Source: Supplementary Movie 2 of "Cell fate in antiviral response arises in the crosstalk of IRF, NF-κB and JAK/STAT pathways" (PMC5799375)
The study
The authors combine stochastic modelling with experiments on mouse embryonic fibroblasts (MEFs) to study how the NF-κB, IRF3 and STAT pathways process two stimuli: bacterial LPS and poly(I:C), a synthetic analogue of viral RNA.

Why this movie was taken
It follows NF-κB in single living cells after poly(I:C), delivered into the cells by lipofectamine transfection. The MEFs stably express RelA-GFP (green), a tagged NF-κB subunit. In resting cells NF-κB is held in the cytoplasm; when active it can enter the nucleus, so the position of the green signal reports its state. Nuclei are stained with Hoechst 33342 (blue). The poly(I:C) is not shown in a colour here. Single confocal field, imaged roughly every 10 to 11 min; the printed clock runs from 00h00m to 24h04m. The related experiments used 1 or 3 µg/ml poly(I:C); which dose this movie shows is not stated. No scale bar is visible.

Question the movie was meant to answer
Does the location of RelA change in individual cells after poly(I:C), and if so when, for how long, and how alike are the cells?

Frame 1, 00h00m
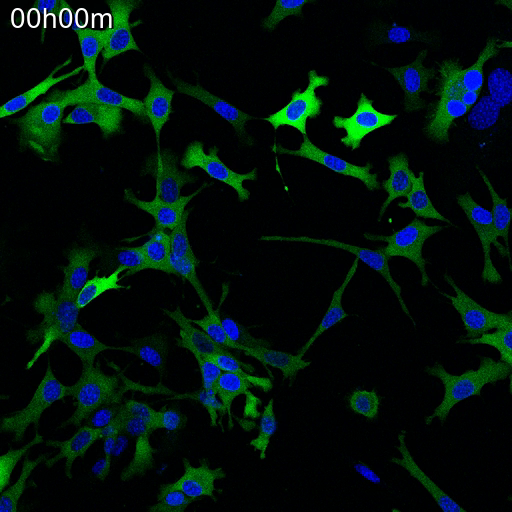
These fibroblasts are resting with respect to NF-κB: in nearly every cell RelA-GFP fills the cytoplasm out to the tips of the processes, while the Hoechst-stained nucleus stands out as a region with little RelA. That fits the known resting arrangement, in which IκB proteins bind RelA dimers, mask their nuclear import signal and favour export.

Transfected poly(I:C) should mimic viral RNA in the cytosol. From other work, RIG-I and MDA5 sense it and signal through MAVS on mitochondria, activating IRF3 via TBK1 and NF-κB via IKK; RNA left in endosomes can also engage TLR3. IKK marks IκBα for destruction, freeing RelA to enter the nucleus, where it induces IκBα and A20, which normally shut the response down. The movie asks when each cell makes this switch and whether it reverses.

The cells already differ before any response. RelA-GFP is several-fold brighter in a few cells than in their neighbours and barely detectable around some nuclei, probably reflecting unequal reporter expression. One cell appears to hold several nuclei. Brightness therefore cannot report activation; each cell's nuclear-to-cytoplasmic balance can. Lipofection probably adds another difference, because RNA uptake varies between cells.

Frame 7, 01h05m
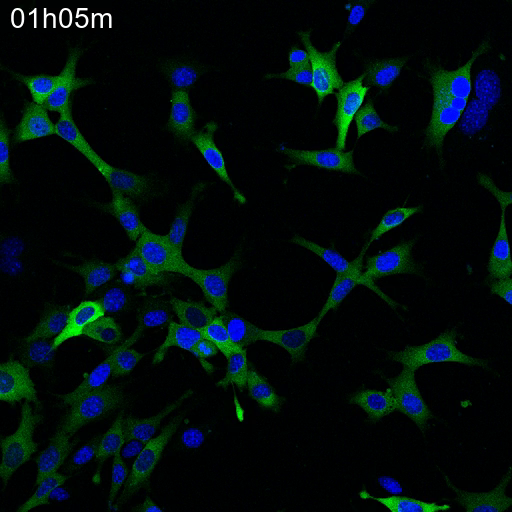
Most fibroblasts have not switched NF-κB on during this first hour. RelA-GFP still fills the cytoplasm and remains low in most nuclei, including in the very bright cell of the left cluster, so IκB is presumably still holding most of the pool. In other work, LPS or TNF sends RelA into fibroblast nuclei within about half an hour. The longer wait here probably reflects delivery: lipid-RNA complexes must be taken up and release RNA into the cytosol before RIG-I or MDA5 can signal through MAVS.

One cell in the upper-left group may be an early exception. Over the last two time points its nucleus takes on more RelA signal, leaving darker spots that could be nucleoli. A change in focus or overlying cytoplasm could look similar, so later frames must confirm it.

The cells remain motile, crawling and rearranging contacts, and a rounded cell has spread out beside a neighbour, so the delay is not general ill health.

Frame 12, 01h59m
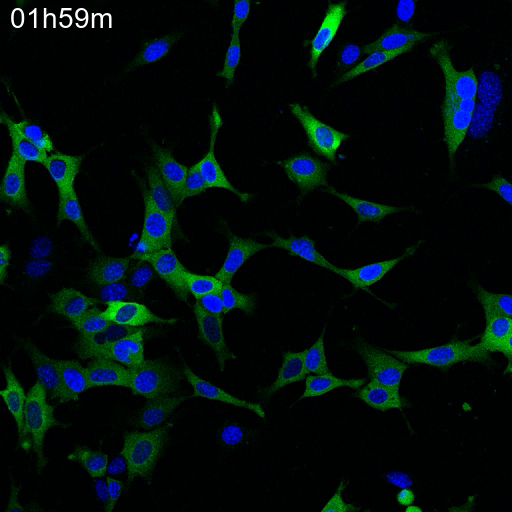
NF-κB is still held in the cytoplasm almost two hours in: across the field RelA-GFP surrounds RelA-poor nuclei, and the brightest cell of the left cluster keeps a clearly excluded nucleus throughout. The possible early responder in the upper-left group does not hold a RelA-rich nucleus, so I withdraw it as evidence of activation. Two other cells show why: each contracts or is overlapped, briefly gains signal over its nucleus, and looks excluded again once it spreads or separates.

The whole population stays silent, so unequal uptake alone is not the explanation. Probably too little RNA has reached the cytosol, or MAVS-to-IKK signalling remains below the level needed to remove IκB.

The fibroblasts keep crawling, breaking long contacts and forming new ones. At the lower edge a bright, spread cell has rounded up, and two rounded bodies now lie there; division and death or detachment are both possible.

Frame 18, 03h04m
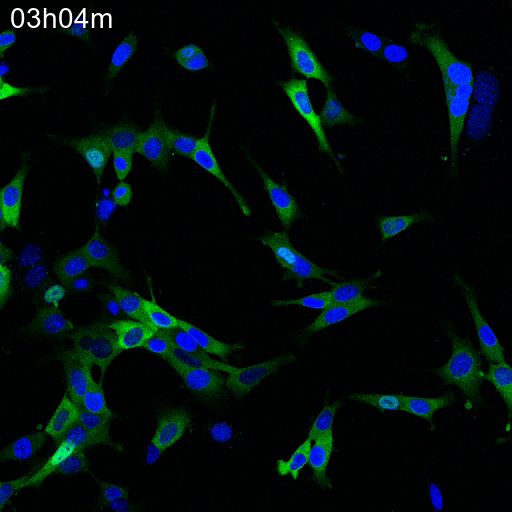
NF-κB has now switched on, but only in scattered single cells. The clearest is in the left cluster: RelA was cytoplasmic at 01h59m, appears in the nucleus by 02h10m, and is concentrated there by 02h21m with little left around it. It stays there to 03h04m. So the wait lies upstream: once IKK is active, IκB loss and RelA import probably take only minutes. Two more cells, at the lower left and lower right, hold RelA-rich nuclei from about 02h42m; one in the upper-left chain and perhaps an overlapped central cell join at 03h04m.

Most neighbours, including very bright ones, still exclude RelA, so reporter level does not set timing and no obvious wave spreads between touching cells. Chance differences in cytosolic RNA or sensor activation are likelier.

Cells are also dividing: two separate their chromosomes at 02h42m to 02h53m. The rounded bodies at the lower edge spread into a paired cell by 02h32m, favouring division over death.

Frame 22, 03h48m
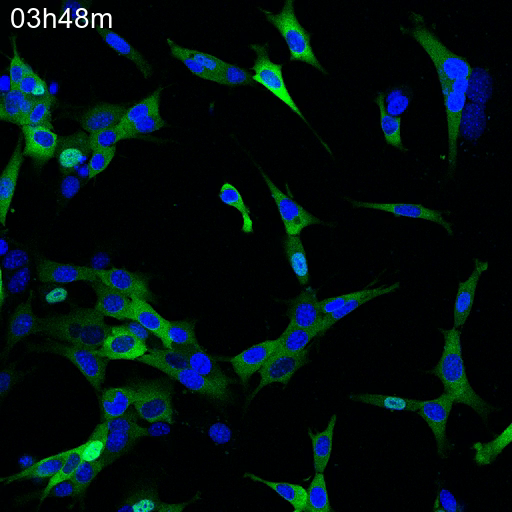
Nuclear NF-κB is holding rather than pulsing, while recruitment of new cells stays slow and scattered. The left-cluster responder has kept RelA in its nucleus since about 02h21m, almost an hour and a half, and the lower-left and lower-right cells are still on too. In other work, a TNF pulse is often already fading by this time as new IκBα returns RelA to the cytoplasm. Here, persistent RNA probably keeps MAVS driving IKK, or dsRNA-induced translation block (for instance via PKR) limits IκBα resynthesis; RelA position alone cannot separate these.

The upper-left chain cell completes its switch by 03h15m, its nucleus filling as its cytoplasm dims. The central cell, now clear of its overlapping neighbour, is confirmed as a responder, though it keeps some cytoplasmic RelA. A cell in the group at the upper-left edge has a RelA-rich nucleus by 03h26m, and another is seen at the lower edge by 03h48m, its onset unseen.

Roughly seven cells are on. A bright fibroblast touching the chain responder still excludes RelA, again arguing against rapid contact-based spread.

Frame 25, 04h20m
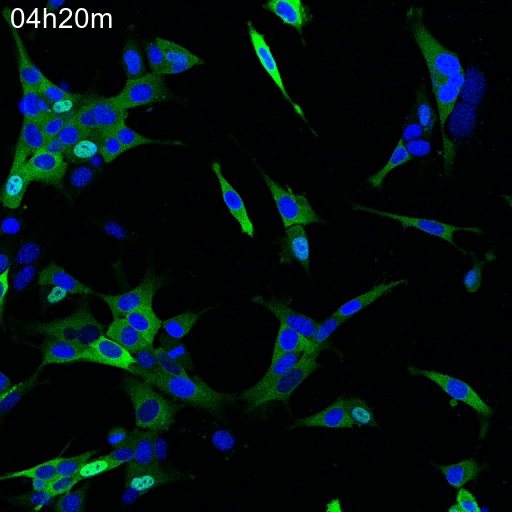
NF-κB stays on in the early responders while single cells keep joining. In the left cluster, the first responder's nucleus has now held RelA for about two hours, and none of the responders I can follow has clearly returned RelA to its cytoplasm. Any resynthesised IκBα is therefore not yet winning against continued IKK activity.

Two cells switch clearly. In the elongated cell at the left edge of the upper group, the nucleus is only faintly enriched at 03h48m and 03h58m, distinctly RelA-rich at 04h09m and brighter still at 04h20m. It keeps much cytoplasmic RelA, so probably only part of the pool has been freed from IκB; dark, nucleolus-like spots support true import. On the right, a slender fibroblast that excluded RelA at 03h37m becomes RelA-rich by 03h58m to 04h09m, then pulls away from the spread neighbour below it, which still excludes RelA. Strongly RelA-rich cells also enter at the lower-right edge, their onsets unseen.

The upper group has closed up around three responders, yet most touching neighbours still exclude RelA, so any secreted or junctional signal is not yet enough to recruit them. One left-cluster cell has aligned its chromosomes in a mitotic plate, so division continues alongside the response.

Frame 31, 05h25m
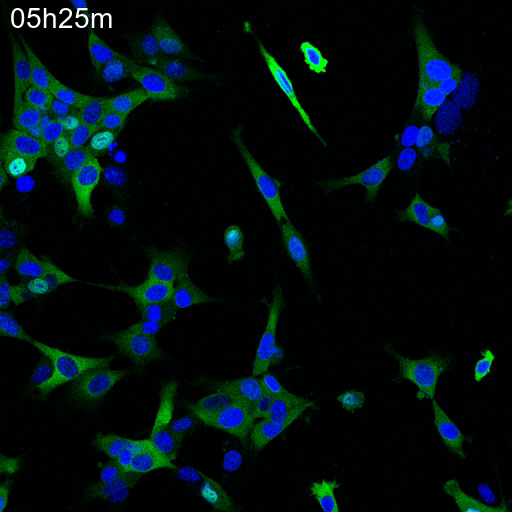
NF-κB activation is still being recruited one cell at a time, and in the first left-cluster responder it has now lasted about three hours. An isolated spindle-shaped fibroblast gives the clearest new switch. RelA is excluded until 04h42m, enters from about 04h53m and dominates the nucleus by 05h14m. With no contacting neighbour, it was probably triggered by its own cytosolic RNA, though a secreted signal is possible. The upper-left group gains another RelA-rich nucleus, while most of its members stay excluded. The right-hand responder crawls onto a RelA-excluded partner and is partly hidden by it, without switching it on.

Persistence is not uniform. The central responder has lost about a third of its nuclear RelA, with Hoechst unchanged, and is approaching balance, so some RelA is probably returning to IκB. The lower-left responder's nuclear RelA falls by almost half between 04h31m and 04h53m; neighbours then pile over it, so export after about two hours is likely but not proven.

The spindle cell shrinks and rounds by 05h25m, as does the lower-right responder. This could be early RNA-triggered death, but some bright RelA-excluded cells also contract, so stress or detachment is possible.

The mitotic plate split by 04h31m; the sister nuclei moved apart, then came back together, leaving completion of cytokinesis uncertain.

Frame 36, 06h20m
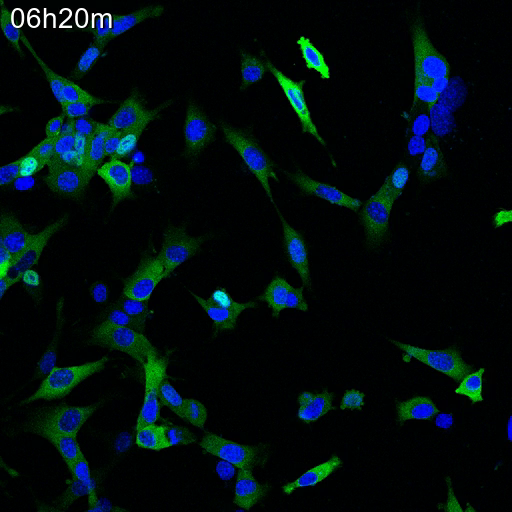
NF-κB signalling remains sustained in most early responders, recruits no clear new cell, and weakens in one. The first left-cluster responder has now kept RelA in its nucleus for about four hours, and the upper-left group still holds several RelA-rich nuclei among excluded neighbours. On the right, the responder that switched on around 04h re-emerges from beside its partner: its small nucleus is partly hidden at 05h25m, stands clear and RelA-rich by 05h58m and stays so, while the partner it has been pressed against for over an hour still excludes RelA. The trigger therefore still acts cell by cell, probably through each cell's own RNA load or sensor activation.

The rounded lower-right responder loses its nuclear enrichment by about 05h47m, three hours after its switch; RelA then fills the small blebbing cell evenly. Export is possible, but rounding also blurs the two compartments.

The rounded spindle responder remains compact with an intact, RelA-rich nucleus and now lies against a RelA-excluded cell; its nuclear signal dips with the Hoechst, so that is focus, not NF-κB cycling. Contraction does not always lead to death: a bright RelA-excluded cell at the lower edge has re-spread.

The lower-central group disperses, and one member shows condensed chromosomes at 06h09m, so motility and division continue.

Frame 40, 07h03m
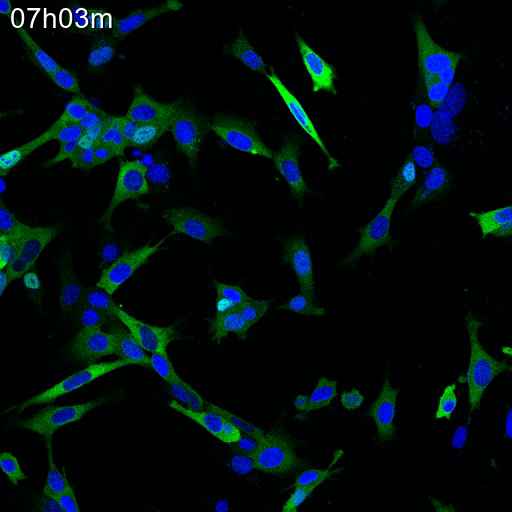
NF-κB stays locked on in the strongest responders, with little clear recruitment. The left-cluster responder has now kept RelA in its nucleus for more than four and a half hours, and the enriched cell of the right-hand pair also holds while its partner excludes RelA. Input to IKK therefore probably still outweighs any IκBα feedback in these cells.

Contact again fails to spread activation. A neighbouring pair crawls onto the compact spindle responder and one member then leaves, yet the touching nuclei remain far poorer in RelA than the responder's. One is slightly raised midway, but cell overlap could explain that. At the lower edge, a bright contracting cell shows new signal over its nucleus by 06h52m to 07h03m, a possible late switch needing confirmation.

The dividing cell in the lower-central group still has a plate-like chromosome array at 06h20m. Two daughters appear by 06h30m, then flatten and surround RelA-poor nuclei, restoring cytoplasmic retention after mitosis.

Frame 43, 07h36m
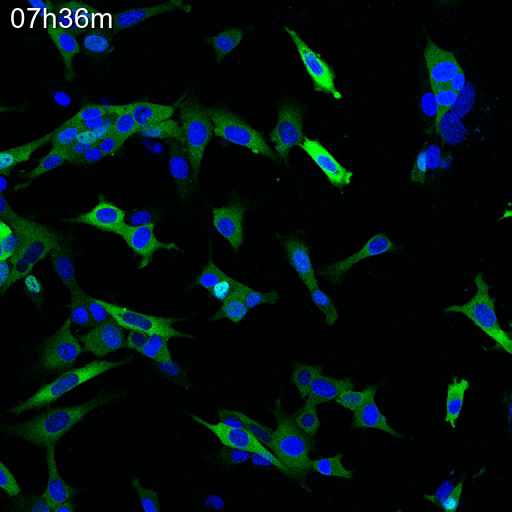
NF-κB stays switched on in the established responders and recruits no clear new ones. The left-cluster cell has now kept RelA in its nucleus for over five hours, while the right-hand responder stays enriched as it contracts and an elongated neighbour crawls away. The compact spindle cell stays strongly RelA-rich more than two and a half hours after its switch, so shrinking has not ended its response. Sustained IKK drive or weak IκBα feedback remains likely.

The upper-left group shows why position needs care: one responder's nuclear RelA fades, but so does its Hoechst as neighbours crowd it, so overlap or focus may explain more than export does. A neighbour's chromatin opens into a crescent by 07h36m, possibly an early mitotic ring.

The late switch I suspected at the lower edge is unconfirmed: only one of that pair can be followed, and its nucleus excludes RelA. Another RelA-rich cell enters at the lower right, its onset unseen.

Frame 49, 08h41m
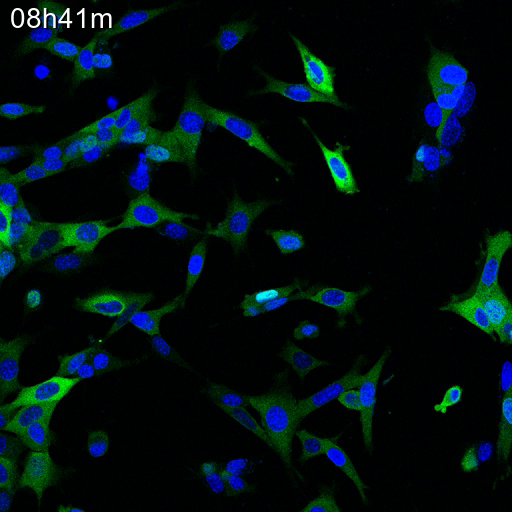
NF-κB stays locked on in the strongest responders, with no clear switch in cells I can follow, but one early responder has now returned RelA to its cytoplasm. The lower-right cell that switched on at 02h42m and rounded at 05h14m shows a RelA-poor nucleus inside a RelA-bright rim from 08h08m to 08h19m. Its enrichment was already gone by about 05h47m, so its nuclear phase lasted roughly three hours. IκBα recapture is plausible, although this shrunken, blebbing cell may not be typical.

The left-cluster nucleus has held RelA for over six hours, although it has become smaller. The spindle responder elongates again with its nucleus still strongly RelA-rich, so its earlier contraction was not terminal. Persistent IKK drive or weak IκBα feedback still fits these two.

A RelA-rich nucleus stands clear at the inner end of the upper group from about 08h08m. If it is the responder that faded earlier, crowding hid it rather than export. A RelA-rich cell also appears at the right edge, its onset unseen, touching neighbours that exclude RelA.

Beside the upper group lies a chain of condensed, RelA-negative chromatin, probably apoptotic. A bright lower-central cell rounds by 08h08m, then dims; detachment, death or focus loss are possible.

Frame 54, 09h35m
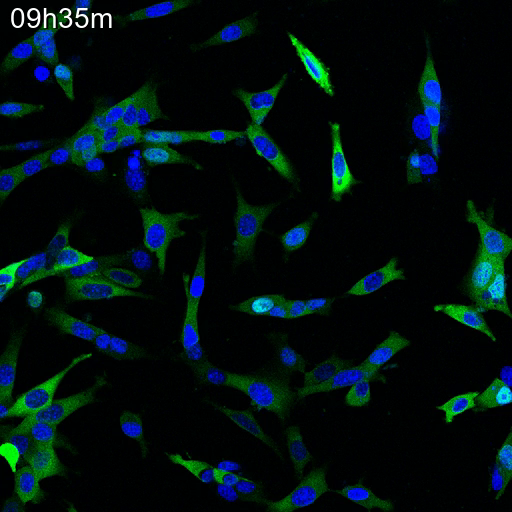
NF-κB remains switched on in several responders, and the movie still gives no clean new onset in a cell that can be followed. The spindle responder spreads and its compact nucleus becomes broader and rounder, still RelA-rich with dark nucleolus-like spots but less intense, with more RelA visible around it. Flattening could produce this, though some RelA may be returning to the cytoplasm as IκBα recovers.

At the right edge, two nuclei within one RelA-bright, vacuolated body are clearly RelA-rich by 09h13m, while an adjoining bright cell excludes RelA and then pulls away. RelA-rich cells also lie at the lower right from 09h02m; one may be the cell that entered there earlier. The upper group keeps its enriched nuclei among RelA-poor neighbours, so activation remains patchy.

The compact lower-right responder, now a teardrop against a neighbour, keeps a RelA-poor nucleus inside RelA-bright cytoplasm, so its shut-off is stable and it has not been re-triggered. Two bright, RelA-excluded cells emerge from the lower-central cluster. If they derive from the cell that rounded earlier, division or focus loss now fits better than death.

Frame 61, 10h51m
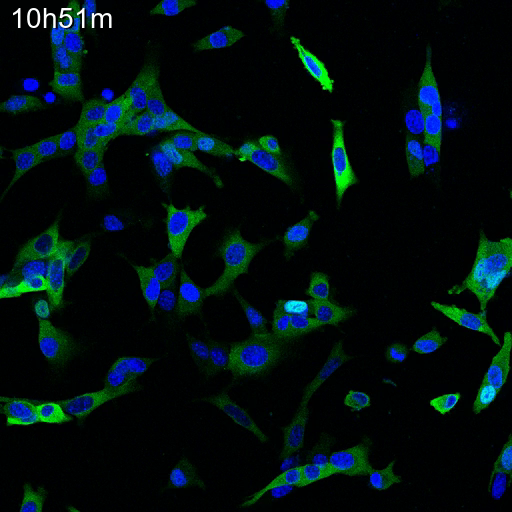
NF-κB stays active in the persistent responders, and I still find no clean new onset. The first left-cluster responder has now held RelA in its nucleus for about eight and a half hours at an almost steady level, although little cytoplasm is visible around it, so its health is uncertain. The spindle cell's nucleus compacts again and its RelA signal brightens from 09h46m, so its earlier dimming was probably flattening rather than IκBα-driven export. RelA-rich nuclei also remain in the upper group and at the right. At the right edge, overlap with a spreading cell obscures whether the pair is losing any RelA.

A RelA-excluded lower-left cell rounds by 09h46m, with RelA signal over its chromatin. By 10h29m two adjoining cells there exclude RelA, so this was probably mitotic mixing followed by restored cytoplasmic retention, not activation. A cell beside the upper chain also rounds, and two small cells follow, probably another division.

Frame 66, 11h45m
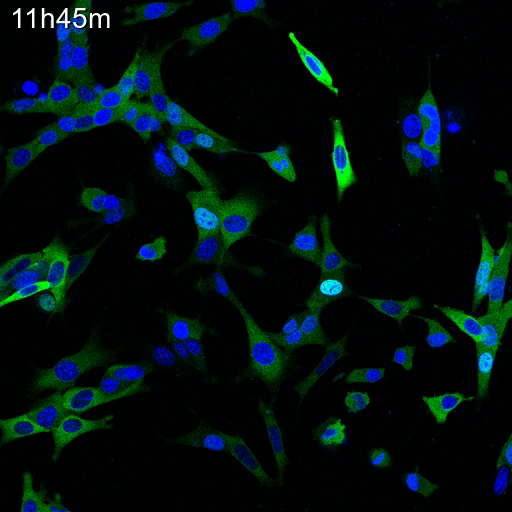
NF-κB can still be switched on from scratch eleven hours in: a central fibroblast gives the first clean onset in hours. Its nucleus excludes RelA through 11h13m, takes some up by 11h24m, is enriched by 11h34m and is clearly RelA-rich by 11h45m, with dark nucleolus-like spots. The long wait followed by import within about 20 to 30 minutes repeats the early responders' pattern, so the variable step still lies upstream of IκB loss. RNA released late, slow sensor build-up or a secreted cytokine could be the trigger. The fibroblast now pressed against it still excludes RelA.

Established responses persist. The spindle responder stays intensely nuclear as its nucleus rounds, and two nuclei at the right edge remain RelA-rich as the overlap there clears.

One cell leaves the central group and contracts by 11h34m. At the end of the upper chain, a compact body holds three RelA-poor nuclei or nuclear lobes by 11h24m; by 11h45m it contracts, part of its chromatin condenses into irregular clumps and RelA spreads evenly around them. Mitotic entry would explain this, as nuclear-envelope breakdown removes the barrier to RelA; nuclear fragmentation is the alternative.

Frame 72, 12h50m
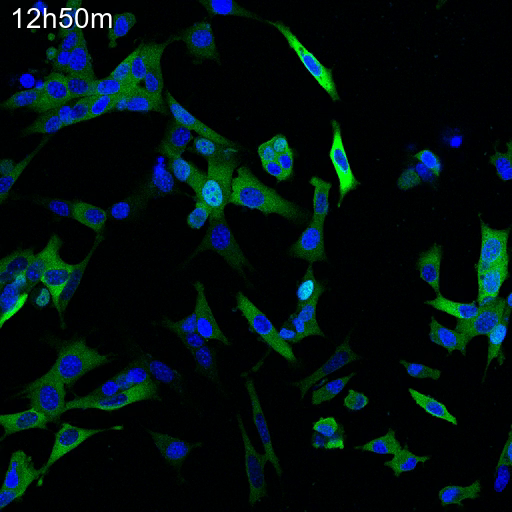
The late central responder shows that a switch made after eleven hours can also be sustained: its nucleus stays RelA-rich, with dark nucleolus-like spots, for more than an hour after enrichment, much like the early responders. The two fibroblasts adjoining it most closely still exclude RelA, so neither contact nor elapsed time alone recruits them. A small cell that crawls up against it gains RelA signal over its nucleus only at 12h50m; overlap could explain that.

Other responses are ending. At the right edge, the two RelA-rich nuclei of the vacuolated body fall to cytoplasmic level by about 12h29m and are slightly RelA-poor by 12h50m, while its cytoplasm stays bright and Hoechst stays sharp. This spread body gives a clearer return than the shrunken lower-right cell, after at least four hours on, so IκBα recapture can prevail in healthy-looking cells. The early central responder has also declined gradually to balance. The spindle responder stays intensely nuclear.

The compact upper-chain body was dividing, not dying: chromatin forms a plate-like mass at 11h56m, separates by 12h07m, and two RelA-poor daughter nuclei lie beside two RelA-raised nuclei by 12h29m. At the lower right, another rounded cell divides by 12h07m and keeps RelA cytoplasmic. In contrast, the multinucleate-looking group at the upper right contracts from 12h18m, and small RelA-bearing bodies, possibly apoptotic, appear beside the upper-left group.

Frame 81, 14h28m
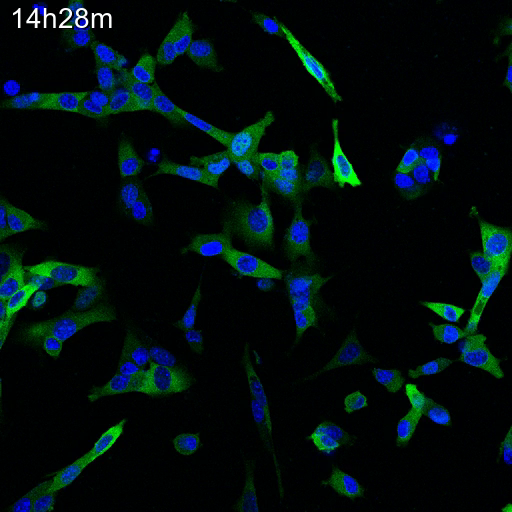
NF-κB stays on in the late central responder: three hours after RelA first entered, its nucleus is still RelA-rich with dark nucleolus-like spots, even as the cell crawls to the end of the upper chain. Its nuclear-cytoplasmic contrast looks softer by 14h28m, perhaps from spreading or partial IκBα recapture. Two adjoining nuclei are modestly raised, but these are probably the upper-chain cells already enriched before it arrived, so they are not evidence of recruitment. The small neighbour whose nucleus gained signal at 12h50m is RelA-poor at 13h01m, so overlap explains that.

At the right edge shut-off completes: both nuclei of the vacuolated body are clearly RelA-poor by 13h12m and stay so, with no second pulse.

The spindle responder stays intensely RelA-rich to 13h45m, dims at 13h56m, and is lost as neighbours crowd over it. Export after nearly nine hours is possible, but burial, focus loss or death is not excluded. The left-cluster first responder remains strongly RelA-positive.

In the four-nucleus body, only the upper nuclei are raised, favouring clustered cells over shared cytoplasm. The contracted upper-right group re-spreads with several intact, mostly RelA-poor nuclei. Condensed, fragmented RelA-negative chromatin beside the central group does look apoptotic.

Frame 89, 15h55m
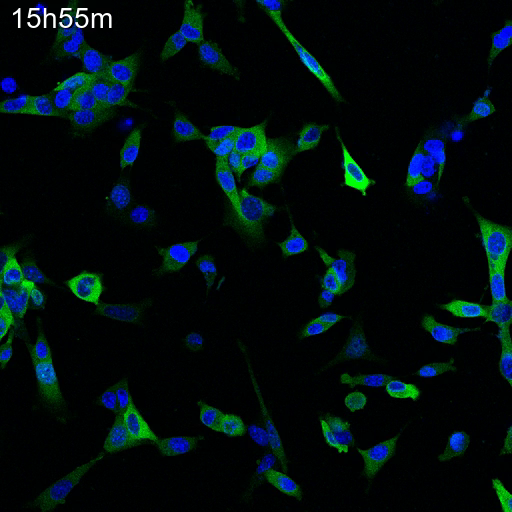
NF-κB switches off in the late central responder, which gives the best-timed complete response so far. Its nucleus is still RelA-rich through 15h01m, fades by 15h12m, is near balance at 15h23m, and excludes RelA by 15h44m to 15h55m as the cytoplasm brightens. The Hoechst-stained nucleus stays sharp, so focus or burial does not explain the loss. The softer contrast at 14h28m may have been its beginning. The nuclear phase lasted about four hours, and most of the exit took about 40 minutes. Resynthesised IκBα recapturing and exporting RelA, helped by A20 damping IKK, probably explains this; declining RNA input could contribute.

Shut-off is not synchronous. Two smaller adjoining nuclei keep modest RelA signal, though crowding blurs them. The left-cluster first responder is still strongly RelA-rich more than thirteen and a half hours after its switch, with only about a fifth less nuclear RelA than at its early peak, so cells in one dish differ several-fold in how long they stay on. Below that cluster, an elongated fibroblast's nucleus looks raised in RelA by 15h44m to 15h55m, a possible late switch needing confirmation.

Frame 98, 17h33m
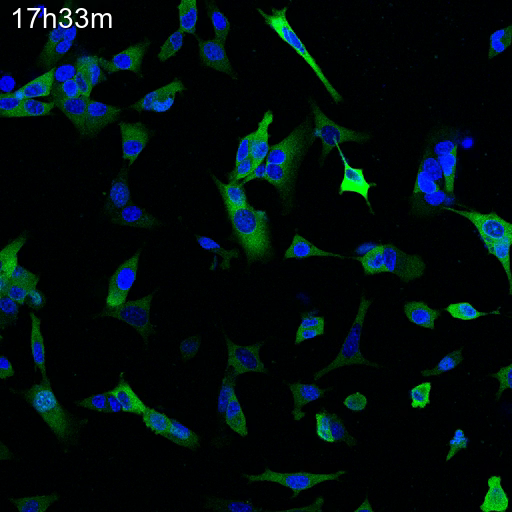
NF-κB can still be switched on for the first time about 16 hours in: the elongated fibroblast below the left cluster is confirmed as a late responder. Its nucleus stays RelA-rich, with dark nucleolus-like spots, through to 17h33m as the cell spreads clear of its neighbours.

Shut-off remains individual. A small cell adjoining the late central responder leaves the group by 17h22m with its nucleus still RelA-enriched, so its earlier signal was not just crowding. The thin spindle at the upper edge does the reverse, its nucleus losing RelA between 16h39m and 17h22m; IκBα recapture is plausible, though flattening could contribute. The left-cluster first responder stays positive.

An intensely RelA-rich compact nucleus emerges in the right-central group at 16h06m and persists to 17h11m; from 17h22m only blurred Hoechst remains. It lies where the spindle responder was buried and is as bright. If it is that cell, burial rather than export hid it, its response lasted about twelve hours, and detachment or death now seems likely. A moderately RelA-enriched lower-right cell shrinks by 17h00m and its chromatin becomes lobed, probably apoptosis. A bright, RelA-excluded binucleate cell also contracts, so shrinkage alone does not track NF-κB.

